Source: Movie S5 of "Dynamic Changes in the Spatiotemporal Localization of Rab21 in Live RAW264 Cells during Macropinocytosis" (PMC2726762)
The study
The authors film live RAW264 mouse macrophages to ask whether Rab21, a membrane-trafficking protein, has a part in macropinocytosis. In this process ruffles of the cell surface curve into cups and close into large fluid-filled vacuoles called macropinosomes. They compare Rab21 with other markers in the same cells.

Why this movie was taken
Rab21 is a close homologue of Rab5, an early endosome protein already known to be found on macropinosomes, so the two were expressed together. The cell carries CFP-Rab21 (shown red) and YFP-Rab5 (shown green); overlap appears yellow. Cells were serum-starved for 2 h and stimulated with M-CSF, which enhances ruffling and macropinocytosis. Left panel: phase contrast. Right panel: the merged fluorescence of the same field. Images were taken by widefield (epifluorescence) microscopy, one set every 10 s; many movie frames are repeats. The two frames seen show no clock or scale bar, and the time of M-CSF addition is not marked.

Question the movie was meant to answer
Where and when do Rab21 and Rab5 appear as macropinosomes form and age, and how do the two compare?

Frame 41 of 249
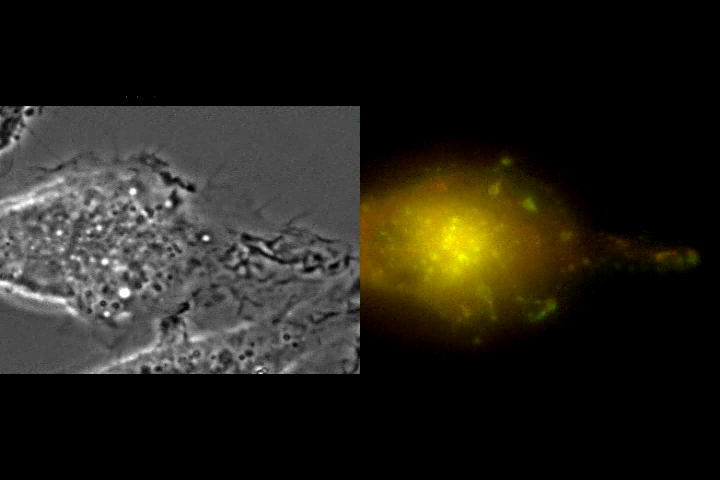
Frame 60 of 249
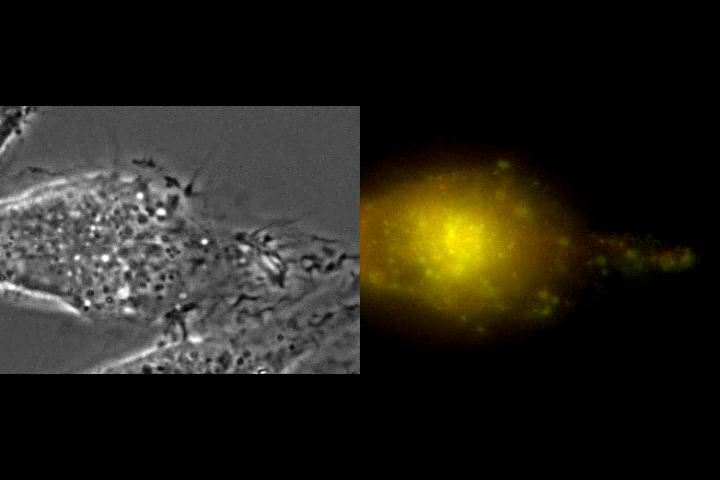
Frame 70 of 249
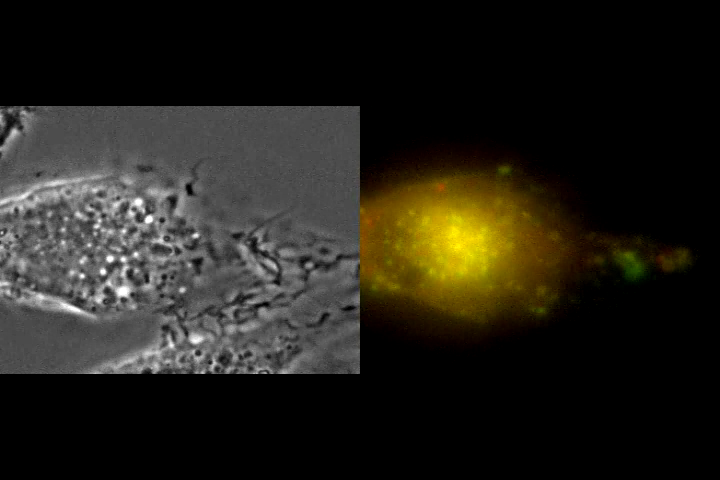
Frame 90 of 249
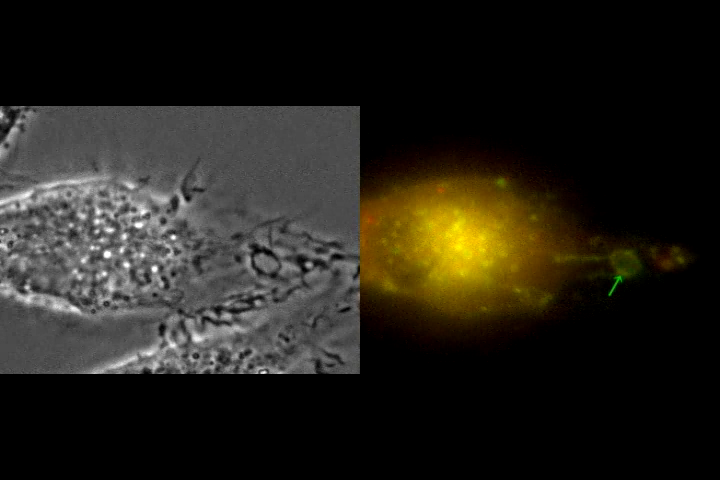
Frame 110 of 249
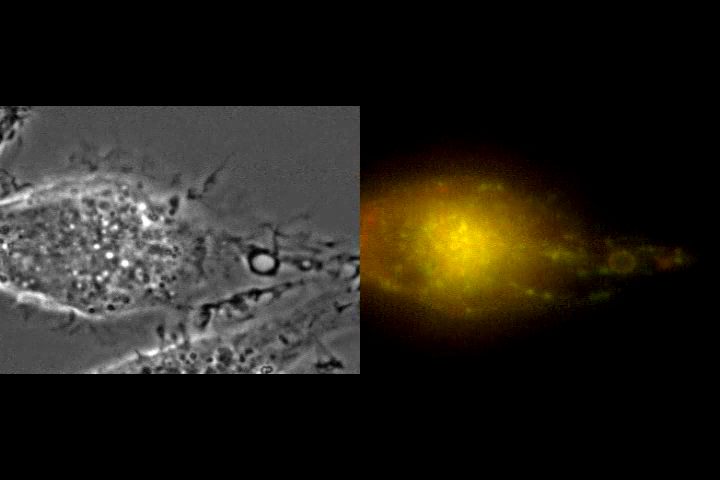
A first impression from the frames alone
Rab5 gathers and forms a ring before the vacuole looks round in phase. Seen: scattered Rab5-rich puncta become one large patch under the folds by 70 and a ring by 77-84, while phase still shows irregular or loop-like folds. A dark-rimmed round vacuole is clear only at about 90. Established: Rab5 is usually treated as an early marker of internalised macropinosomes. Inference: Rab5 may enter the cup membrane before scission. Alternatively, the vacuole is already sealed but still squeezed by actin, or Rab5 endosomes line the cup. Rab5 on an open cup would let early-endosome identity begin before closure.

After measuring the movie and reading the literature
Rab5 marks a vacuole before it looks round
In one clear event in one macrophage, the early-endosome protein Rab5 coats a forming drinking vacuole about 30 to 50 seconds before the vacuole looks round, but the movie cannot show whether it was still open to the outside, and the paper's own figure and model already contain this.

The test that would decide the matter, whether the compartment was sealed when Rab5 arrived, cannot be run: the movie has no sealing, membrane or actin marker. What can be claimed rests on one clear event in one cell.

Macropinosomes form when surface folds close around fluid. The first reader saw Rab5 build up and form a ring before the vacuole looked round, and asked whether Rab5 had entered a still-open cup.

The observation holds in that event. Images change every five frames, so each step is 10 s. Between frames 61 and 66 Rab5 signal over the folds rose from 27 to 40 while Rab21 stayed at 32; Rab5 reached 48 at 71 and 50 at 81, then fell as Rab21 rose. Flat Rab21 in the onset step, steady focus and no rise elsewhere argue against an artefact. Rab5 was first a diffuse patch over parallel slits, then by eye a ring from 76-81. The phase outline first closed at 81, elongated (aspect ratio about 2.3), and was 1.65 at 91 and 1.3 at 101. Onset leads the rounder shape by about 50 s; the ring leads the first closed-looking outline by at most 10 s.

Some measurements weaken this. Before frame 61 both channels rise together. The closed outline at 81-91 depends on threshold, and the averaged profile at 81 is filled, not ring-like. I did not see puncta merging. A second site shows a similar order but dips and gains Rab21 alongside; a third lacks its onset. No other movie viewed carries Rab5.

Not round is not the same as open. In Movie S4 a loop collapses to a streak and rounds up later. In another cell type, surface quenching shows that sealed macropinosomes are at first irregular and squeezed. Conversely, spherical forms can be unsealed. I favour Rab5 arriving on a late-closing or just-sealed, squeezed compartment (about 0.55), an open cup at about 0.3. Against my choice, the quenching study places RAB5 with the later, round stage, and no closed outline is detected when Rab5 first rises.

The source paper already shows this. Figure 5A at 160 s shows the same vacuole with a Rab5 ring around a loop-shaped phase body and almost no Rab21 ring, and a round body at 210 s. Figure 8 places Rab5 on the inner membrane of cups, and the Discussion cites Rab5 on circular ruffles. Later work links Rab5 to sealing.

The finding is real but ordinary. What is left is one event's time course, and the caution that a round shape does not mark closure.

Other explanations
1. Rab5 enters the open cup before scission. About 0.3. For: the patch at 66 lies over two parallel slits with no closed outline until 81; the paper's model puts Rab5 on cups; reviewed work reports Rab5 on cups. Against: an open mouth is not visible, and a two-dimensional phase image cannot show one.
2. Rab5 endosomes surround the cup or fuse with it. About 0.1. For: puncta are present, one bright punctum sits at the upper edge, and the early signal is filled rather than ring-like. Against: most of the signal is a smooth patch then a continuous ring, with no visible convergence; widefield blur leaves this open.
3. Thickness, focus, bleed-through or scaling artefact. About 0.05. For: both channels rise together before frame 61. Against: flat Rab21 at the onset step, steady sharpness, no rise at tip or body. The faint early red ring at 76-86 could include bleed-through, but that does not affect green onset.
4. Sequential-channel timing. Phase and fluorescence may differ by seconds within a 10-s set; too short for a 30-50 s lead, but it could erase the 0-10 s lead of the ring over the closed outline.

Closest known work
Nearest: PMC2726762 (source, opened): same cell, same ring-before-round panel and Rab5-on-cup model. Left as new: only the 10-s time course of Rab5 against phase outline in one event.
PMC8590015 (opened passages): sealed macropinosomes are irregular and squeezed, tested with surface quenching; RAB5 follows the first Phafin2 pulse. Same shape sequence; differs in cell and probe, and places RAB5 with the later, round stage.
PMC4179697 (opened): review by the same group; Rab5 recruited to cups with RN-tre, Rab5 recruitment overlapping PI(3,4,5)P3, Rab5a active just after recruitment to nascent macropinosomes.
PMC8980073 (opened passages): Dictyostelium Rab5A on new macropinosomes with time zero at closure; cites work that Rab5 promotes sealing and scission. The probable paper (Maxson 2021, cited) was not found by two searches and not opened.
PMC514490 (opened passages): Rab5 effector Rabankyrin-5 on ruffles and new vesicles; roles before or after closure left open.
PMC8203412 (opened passages): RAW264 compartments weak in Rab10 transiently acquire Rab5.
PMC8355319 (opened passages): shape and sealing by lattice light sheet; spherical bodies can be unsealed and collapse back; no Rab5 passage returned.

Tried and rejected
The first ring measurement included the drawn green arrow and inflated the values; redone with the arrow masked. Drift, focus and whole-cell brightness change were tested and rejected as causes of the onset step. Dating closure from the phase outline was tried and rejected as a sealing test: it depends on threshold, and shape and sealing are separable. Radial profiles at frame 81 do not resolve the ring, possibly because the shape is elongated. Movie S1 was opened but not analysed. Repeat by Rab5 in other movies could not be tested.

